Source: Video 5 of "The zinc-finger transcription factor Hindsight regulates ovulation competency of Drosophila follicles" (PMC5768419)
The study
The authors use RNAi to deplete the zinc-finger transcription factor Hindsight (Hnt) in the follicle cells of stage-14 (mature) Drosophila egg chambers, and test what it does in follicle maturation and ovulation.

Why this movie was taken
It is one of a set comparing control follicles and two hnt RNAi lines, each given ionomycin or octopamine. This one shows hnt RNAi line 1 with octopamine, a signal released from nerves in the ovary. Isolated egg chambers, each an oocyte surrounded by a layer of follicle cells, lie in an imaging chamber. The FC2 Gal4 driver (late stage-14 follicle cells) expresses both the RNAi and the calcium sensor GCaMP5G, shown in grey (brighter when calcium rises). Single panel, Zeiss Axio Zoom microscope. Octopamine was added after frame five, to 20 µM final. The methods give 0.2 frames per second; the printed clock runs from 00:00 to 37:20 (units not printed, probably min:s), which does not match that rate if every frame was kept. No scale bar.

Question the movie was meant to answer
Does calcium in the follicle cells of these egg chambers change after octopamine is added, and if so when and where?

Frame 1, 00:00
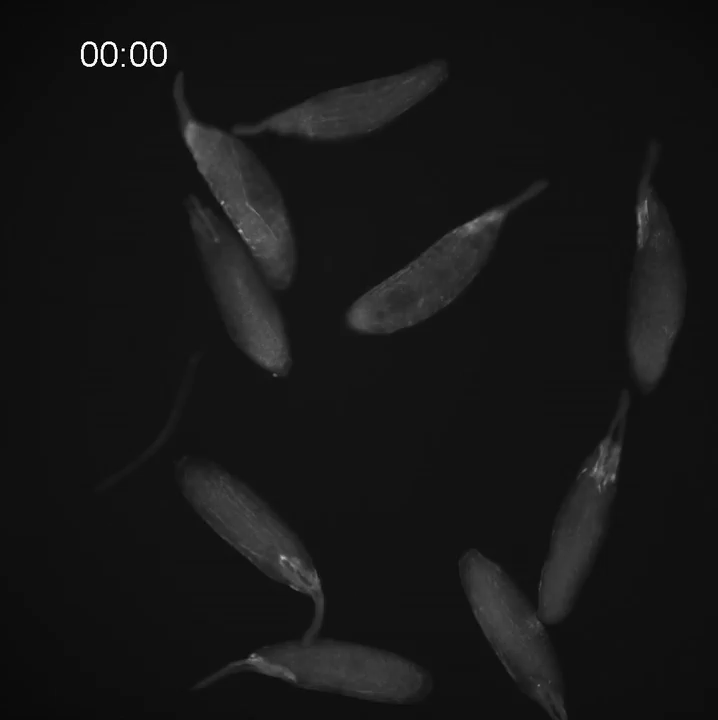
Nine mature egg chambers lie here before octopamine, each an oocyte in its eggshell wrapped by a thin follicle-cell layer. The tapered stalk on most of them is the dorsal appendages, eggshell extensions that mark the anterior; the rounded opposite end is posterior.

In earlier work on normal flies, octopamine from ovarian nerves binds the receptor Oamb on these follicle cells and raises their calcium. This activates the protease Mmp2 at the posterior, and the follicle layer breaks open there and slides off, freeing the egg. Here the cells are depleted of Hnt, so octopamine will test whether they can still turn that signal into a calcium rise. If they cannot, the fault could lie at the receptor or further down the pathway; the ionomycin movies help separate these, because ionomycin raises calcium without the receptor.

For now the follicle cells appear to be at rest: GCaMP is dim and fairly even along most chambers, with no chamber uniformly bright. Several have brighter strands around the appendage base, and one near the top has a brighter surface overall. One frame cannot say whether these patches are higher calcium, more sensor, overlapping cells or eggshell autofluorescence, so each chamber's own starting level is the baseline.

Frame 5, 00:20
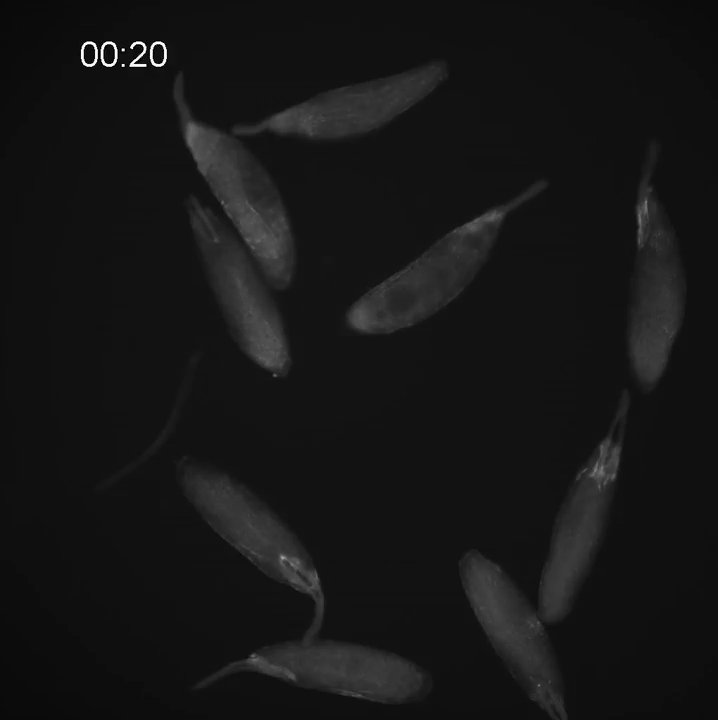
The follicle cells stay at rest through these last seconds before octopamine: no chamber brightens and no calcium wave starts at either pole. With five frames over 20 clock units, the clock fits seconds at the stated 0.2 frames per second for this stretch, so this is the fifth frame and completes the baseline.

The change is downward. GCaMP dims gradually in the chamber that began brightest, in the central one and in the lower-left one, by about a tenth to a fifth including appendage bases and fine surface strands; the others lose less. The tips of the dorsal appendages, mostly eggshell, hardly dim over the same frames, so lamp bleaching alone would not explain the larger losses. A slight focus shift could contribute, since the strands also lose sharpness; calcium settling after handling is another possibility, and one sensor cannot separate them. Either way, these Hnt-depleted cells show no spontaneous calcium rise here, and a response to octopamine should be judged against this falling level. All layers still look intact, with no rupture at the posterior.

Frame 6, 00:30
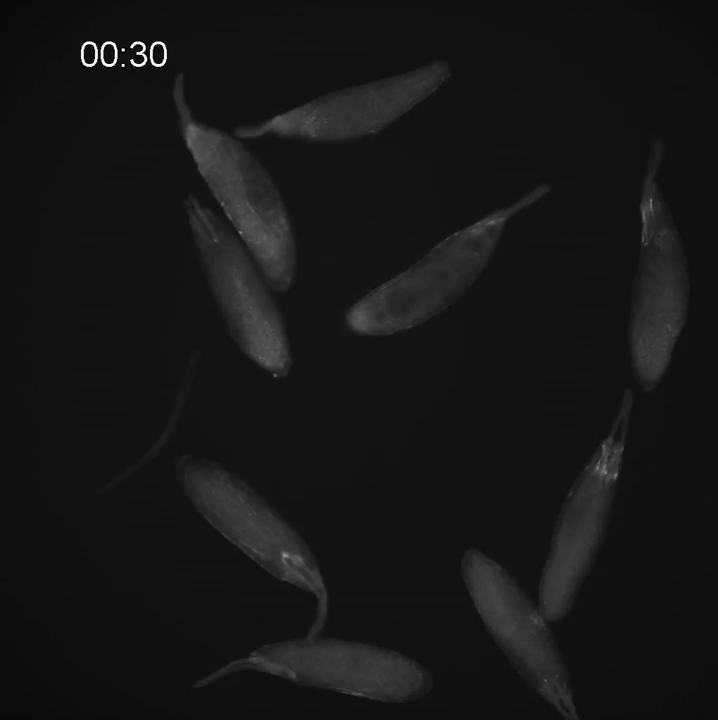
The follicle cells have not answered octopamine yet. By the clock, it went in within the last ten seconds or so, and the small displacement and tilt of several chambers, most obvious in those on the right and at the bottom, fits fluid entering the dish. The egg chambers are being carried passively rather than contracting, since their outlines stay the same.

GCaMP does not rise at either pole or along any chamber. The central chamber and the strands at several appendage bases look slightly dimmer, but these structures also shift or rotate through focus, so this is not good evidence of falling calcium.

The silence does not yet show a defect in the Hnt-depleted cells. Octopamine must still mix and reach the cells, and Oamb would then have to act through its G protein, probably to release stored calcium and draw in more from outside. The follicle layers show no visible rupture.

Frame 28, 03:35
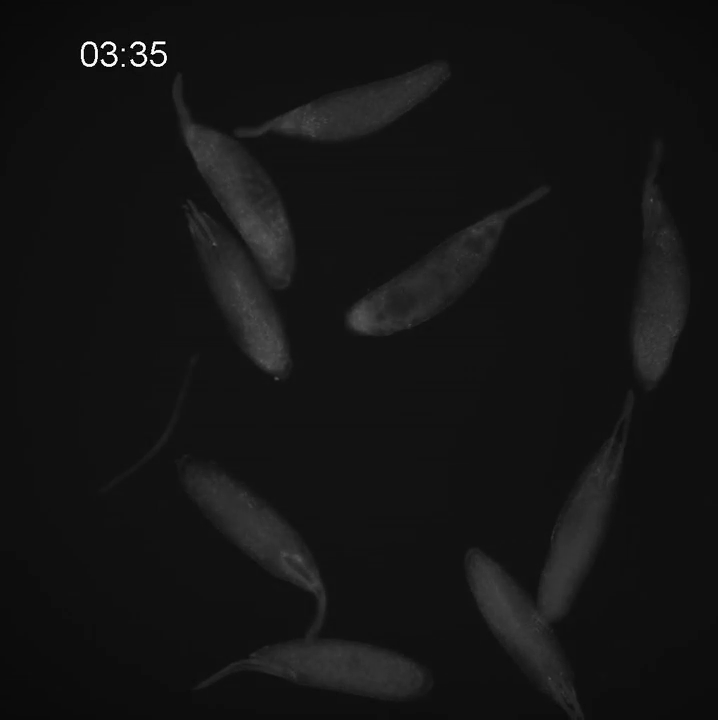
About three minutes after octopamine, the follicle cells still show no calcium rise. GCaMP does not increase at the posterior, at the anterior or as a wave in any chamber, and the brighter posterior tip of the central chamber was there at the start.

Calcium is probably falling at the anterior instead, and in most chambers. The bright strands around the appendage bases of the two right-hand chambers lose about half their signal or more, mostly within a minute and a half or so, and the anterior ends of the upper-left, central, lower-left and bottom chambers lose about a quarter. The main follicle layer loses only about a tenth, no more than the eggshell appendage tips, so bleaching could explain the layer but not the anterior. I suspect cells disturbed by handling are recovering, though dying cells leaking sensor, or slight rotation, could look similar.

The silence is not yet abnormal: in the paper's control movie the follicle cells are equally quiet at this time, and earlier work saw the octopamine rise at around six minutes (PMC4608792). No layer has visibly ruptured.

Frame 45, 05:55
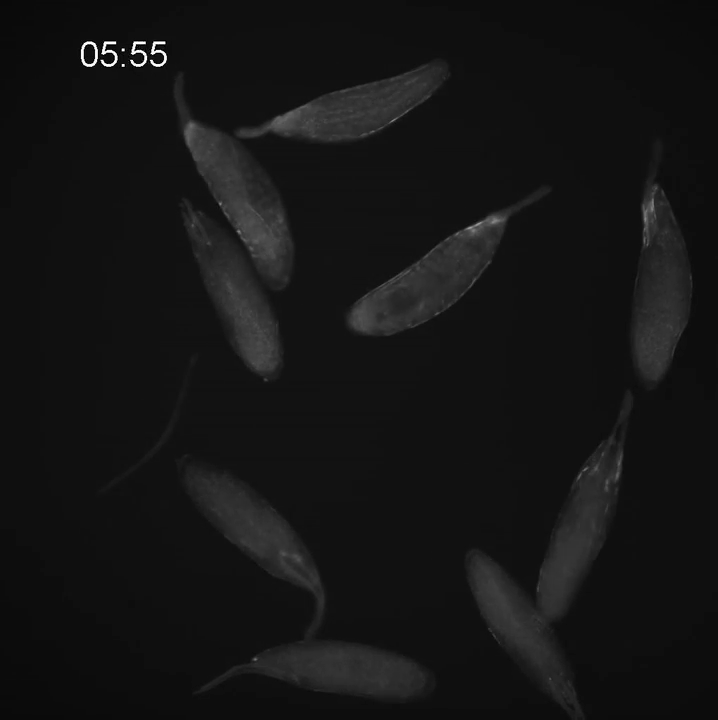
The follicle cells begin to raise calcium about three and a half minutes after octopamine, but weakly and chamber by chamber. The top chamber leads, between about 04:05 and 04:25, as GCaMP strengthens in lengthwise lines and along one edge. The upper-left chamber starts at nearly the same time, the central one by about 04:55 along its edges and anterior, then strands at the appendage base of the right-hand chamber near 05:15 and of the lower-right one by 05:55. The left, lower-left and bottom chambers barely change.

A true calcium rise is the likeliest reading. The central chamber hardly moves, yet its anterior signal doubles and its body gains about half, while its eggshell appendage tip stays nearly constant, which a focus or lamp change should not do. The timing is normal too: in the control movie the rise begins at about five minutes. What looks poor is its size. No wave starts at the posterior, and the central chamber's posterior tip stays about as bright as before.

The strands return in both right-hand chambers, which argues against dying cells leaking sensor. Hnt-depleted cells therefore probably retain some octopamine response, though spontaneous activity is possible. No layer has visibly ruptured.

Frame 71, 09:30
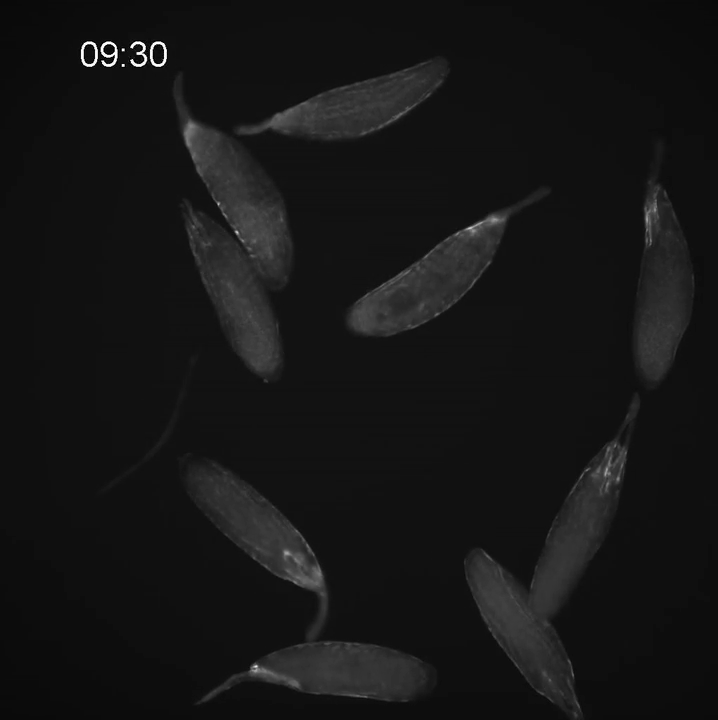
The follicle cells of the chambers that had stayed quiet now raise calcium too, so all nine take part, mostly at the anterior. In the lower-right chamber GCaMP at the appendage base nearly doubles within about a minute and a half. The lower-left chamber starts near 06:35 and is still climbing at 09:30. In the bottom chamber a small bright spot is followed, by about 07:45, by a streak along the adjoining surface, and the left chamber and the lower-right chamber's neighbour brighten more modestly. The central chamber's edges also gain.

Eggshell appendage tips stay constant while this happens, so a true, sustained calcium elevation is likelier than refocusing, perhaps held by continued calcium entry. Small shifts of the bottom and lower-left chambers could add a little. Averaged over the chambers, anterior signal is now about 1.8 times its level at 03:35, only about back to where it began the movie.

The broad follicle layer gains only about a fifth, where the control's rises about threefold, and the posterior gains least. The layer edge-on brightens along most of its length, but no wave crosses it and no layer has opened. Octopamine is thus heard on time, but weakly.

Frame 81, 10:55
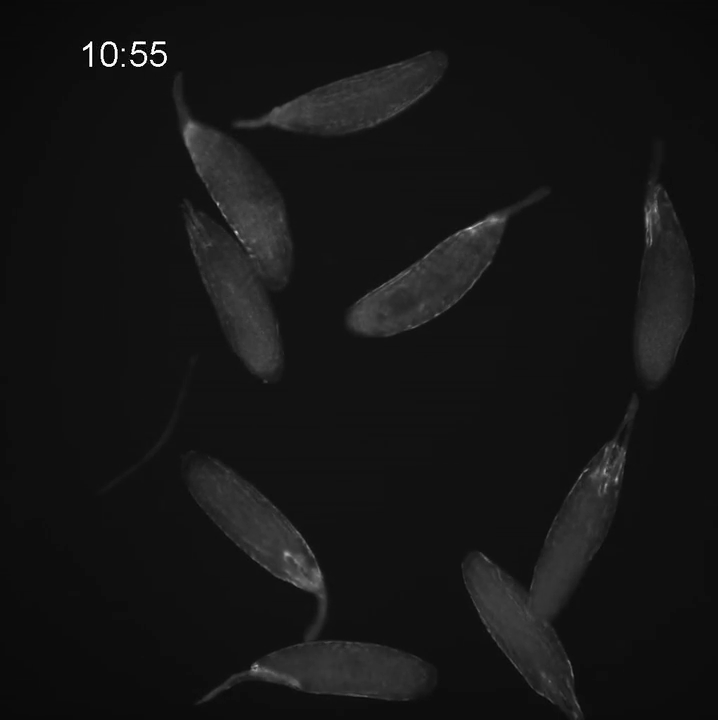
The follicle cells have settled into a plateau: about ten and a half minutes after octopamine, no further chamber joins in and none returns to its earlier low. GCaMP stays in the same anterior strands and edges. The lower-left strands and the central chamber's edges hold their peak, while the bottom chamber's anterior spot weakens by about a tenth and the top chamber's lower edge fades slightly as that chamber shifts, changes too small to separate from movement or focus.

A signal that neither spreads nor pulses over nearly a minute and a half fits steady, local calcium elevation. Folds exposed by movement are a weaker explanation, because the central chamber has hardly moved since before its signal rose. The cells around the appendage base may respond more, or may simply be crowded or richer in sensor.

The main follicle layer remains dim and the posterior gains little, so the anterior signal is not recruiting a strong rise where normal rupture begins. The layers show no visible opening.

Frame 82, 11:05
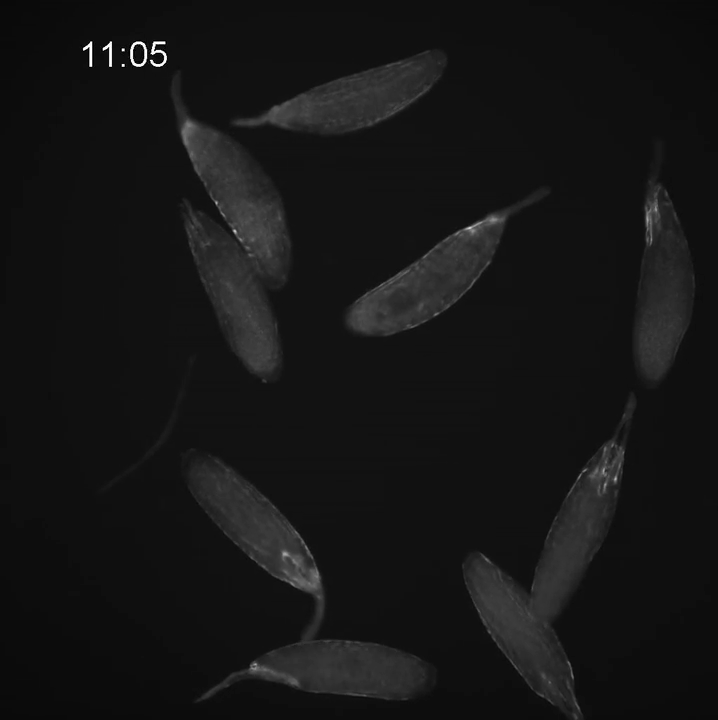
The follicle cells hold the same plateau over these ten seconds: no chamber brightens or dims beyond frame-to-frame flicker, and no rise appears at any posterior end. Several chambers drift very slightly, and their bright features travel with them, including the row of spots along the upper-left chamber's edge and the strands at the lower-right appendage base. The signal therefore belongs to fixed places in or on the follicle layer.

GCaMP5G should report a calcium change within about a second, so a sizeable wave or spike lasting several seconds would probably have shown here. Its absence fits steady calcium or simply a constant amount of sensor in folded or edge-on cells, and does not help decide between them. The follicle layers show no visible opening.

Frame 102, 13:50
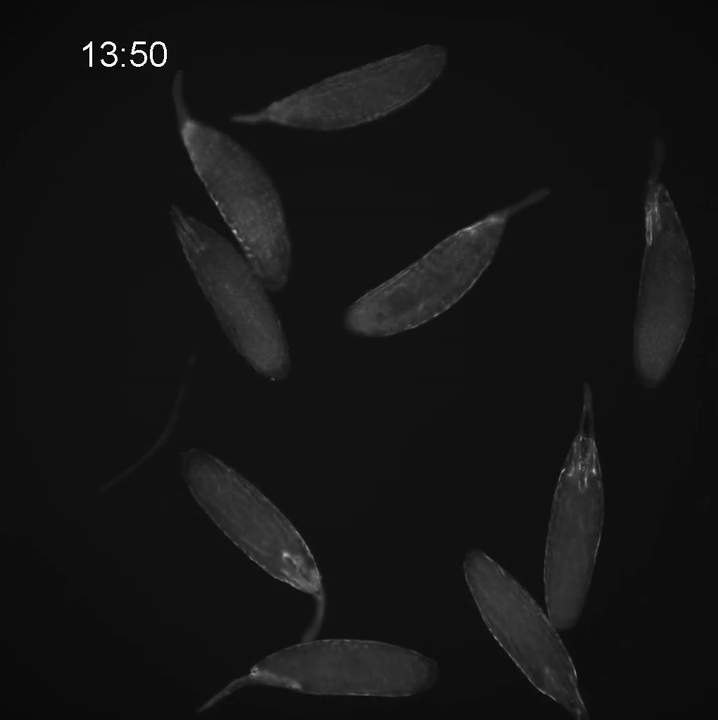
The follicle cells come off their plateau very slowly by about thirteen and a half minutes after octopamine. No wave or broad calcium rise develops, and GCaMP falls by roughly a tenth in the top, central, right-hand and bottom chambers, while the lower-left strands nearly hold. The central chamber has not moved, so this is not a viewing effect there; but eggshell appendage tips dim by a similar fraction, so bleaching probably explains most of it and calcium may be nearly steady.

The main event is movement. From about 11:35 to 13:25, fastest after 12:10, the lower-right chamber swings by some 15 to 20 degrees around its posterior end, which moves out from against its neighbour, and the left chamber pivots more slightly. Their shapes hold, so they are probably being carried by fluid or settling rather than contracting. The lower-right anterior strands keep their pattern through the swing, while thin bright edges grow clearer along its flanks as it turns, a reminder that viewing angle can add to edge signal.

The newly exposed posterior is rounded, dim and apparently closed. In earlier culture work octopamine-induced ruptures accumulated over two to three hours (PMC4608792), so intact layers say little yet.

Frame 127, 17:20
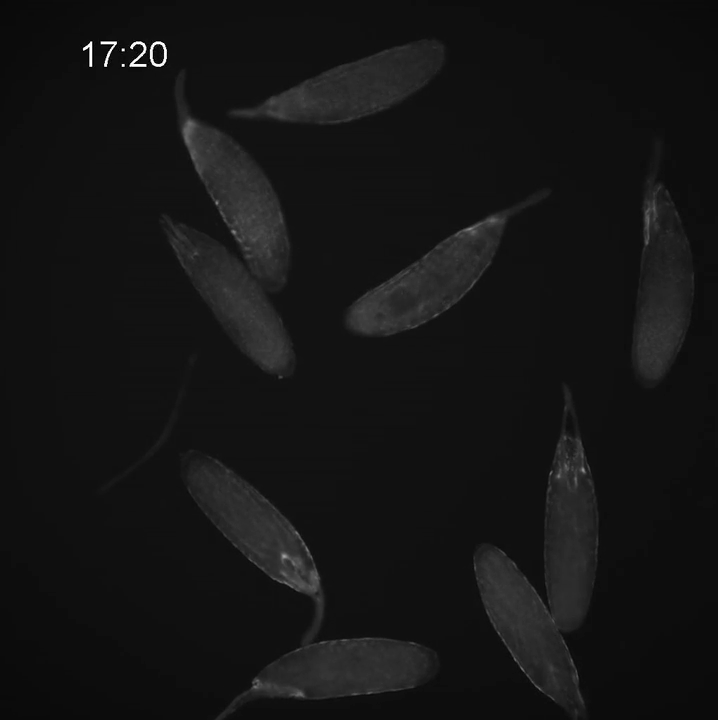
The follicle cells give no new calcium response by 17 minutes after octopamine. GCaMP stays in the same anterior strands and edges, with no wave, pulse or posterior rise, and the weak signal keeps fading by about a tenth, in the body as well as the anterior. The lengthwise lines on the top chamber soften and do not return, and the lower-right appendage-base strands dim while keeping their pattern.

The central chamber is the fairest test because it barely moves, and its anterior and edges fade by about a seventh, so changing view is not the reason there. Eggshell appendage tips dim about half as much, so bleaching could explain roughly half of the loss and a little calcium recovery the rest, though that difference is small.

Movement continues passively: the lower-right chamber and its neighbour tilt with posterior and flank in contact, and the bottom chamber begins to tip its anterior downward in the field, by about 8 degrees. If Oamb were strongly driving these Hnt-depleted cells, calcium should have risen through the broad follicle layer by now, as it does in the control. That layer stays dim and visibly unbroken, consistent with weak octopamine signalling.

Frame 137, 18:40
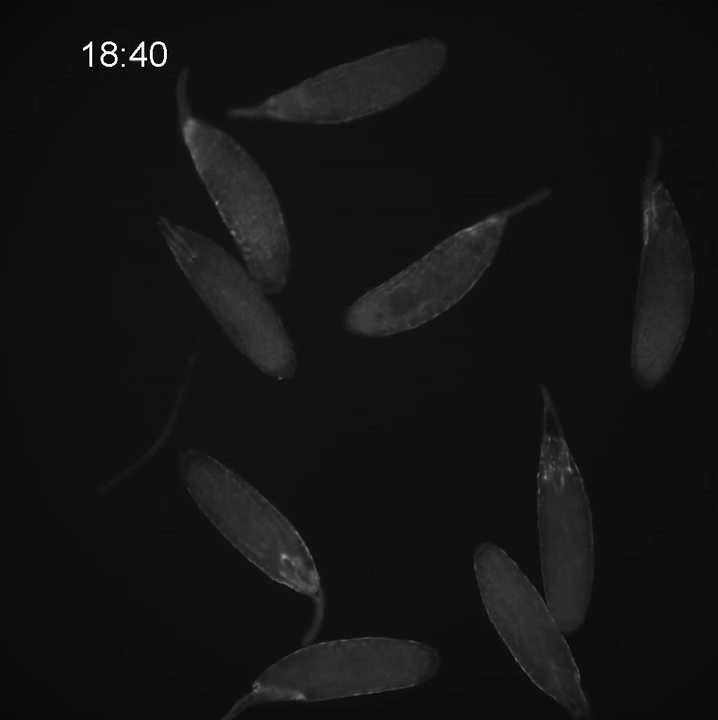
The follicle cells show no new calcium response to 18 minutes after octopamine: GCaMP stays in the same anterior strands and thin edges, the broad layer remains dim, and no posterior end brightens.

The clearest event is again passive movement. The lower-right chamber leans slowly for about a minute, then its anterior swings quickly between about 18:25 and 18:40 while its posterior stays against its neighbour. The chamber keeps its shape, and follicle cells are not muscle, so drift or a small slip at the contact is more likely than contraction. Its appendage-base strands move with it and keep their arrangement, dimming only slightly. That marks them as fixed cells seen from a new angle, and gives no evidence of calcium spreading between cells.

The nearly still central and lower-left chambers keep the same anterior pattern, a few percent dimmer, much as bleaching would leave a steady signal. Persistently raised calcium in those anterior cells therefore remains the simplest reading. No layer has visibly opened.

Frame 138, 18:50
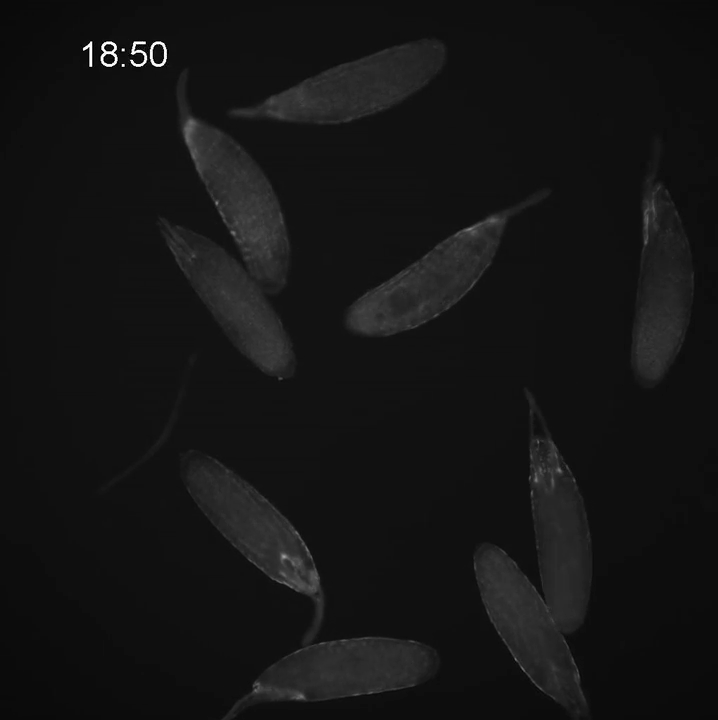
The follicle cells make no new calcium response in these ten seconds. The lower-right chamber just continues its swing: its anterior moves toward its neighbour's posterior side while its own posterior stays in contact, so the two chambers come to lie more nearly parallel. The body and both dorsal appendages turn together without bending, as expected for a stiff eggshell pivoting on a contact point, probably carried by fluid or settling.

GCaMP in this chamber's anterior strands keeps the same pattern and nearly the same brightness through the turn, so these are fixed cells or folds, not a moving calcium signal. The contact with the neighbour does not brighten in either chamber, so the sliding itself evokes no visible calcium rise. The other chambers hardly move or change, and their posterior ends stay dim and closed. This adds nothing for or against a weak octopamine response.

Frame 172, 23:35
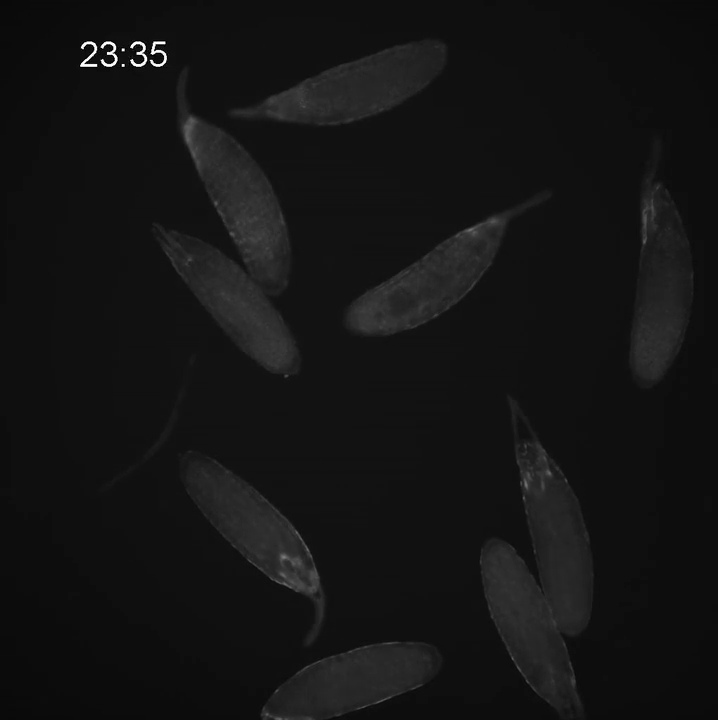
The follicle cells give no new calcium response by about 23 minutes after octopamine: no wave or broad GCaMP rise develops, and no posterior end brightens. The lower-left chamber is the best test because it barely moves. Its anterior strands keep the same pattern but lose about an eighth of their signal, and most other chambers fade by similar amounts. Eggshell appendage tips fade by about the same fraction, so bleaching is enough to explain it. That leaves calcium in those cells roughly steady rather than pulsing or clearly recovering.

Passive movement continues. The lower-right chamber leans slowly onward, its strands travelling with it. The bottom chamber, already tilted, tips by about a further 10 degrees from about 21:00, then slides quickly between about 22:35 and 22:55 until its appendage base lies at the border of the field, so the loss of its anterior signal says nothing about calcium. Its visible outline stays smooth, and no layer has visibly ruptured.

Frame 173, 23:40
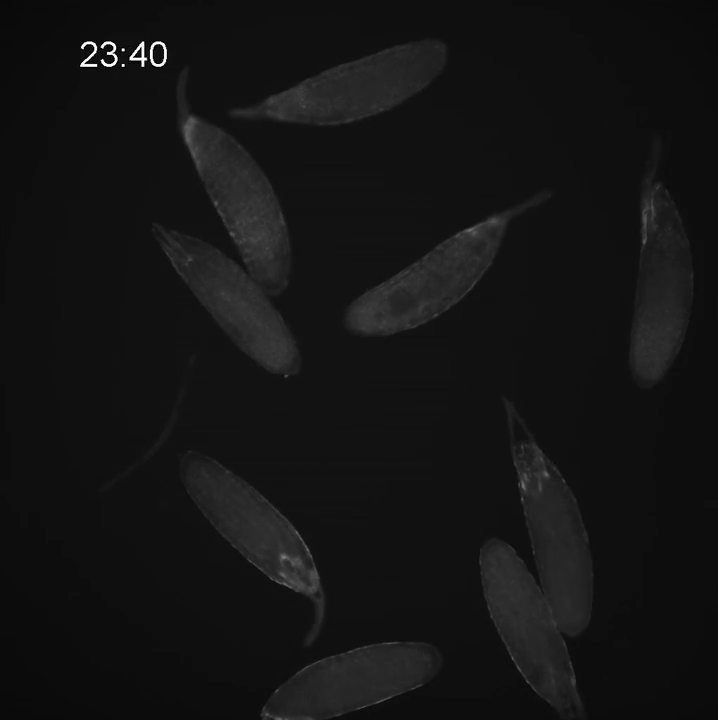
The follicle cells make no new calcium response in these five seconds: GCaMP does not rise in the broad layer or at any posterior end, and the other chambers neither move nor change beyond flicker. A fast spike or wave passing through now would probably have shown, so this quiet extends the lack of any strong octopamine response to about 23 minutes.

Only the lower-right chamber moves, in a small quick step of its slow lean. Its anterior shifts sideways while its posterior stays against its neighbour. The dorsal appendage tips travel slightly farther than the body strands beside them, which fits a pivot, perhaps with a little roll or flexing of the appendages. Fluid or a slip at the contact probably drives it. The anterior strands keep their arrangement and brightness, again marking fixed cells or folds rather than a spreading calcium signal. The layers show no visible opening.

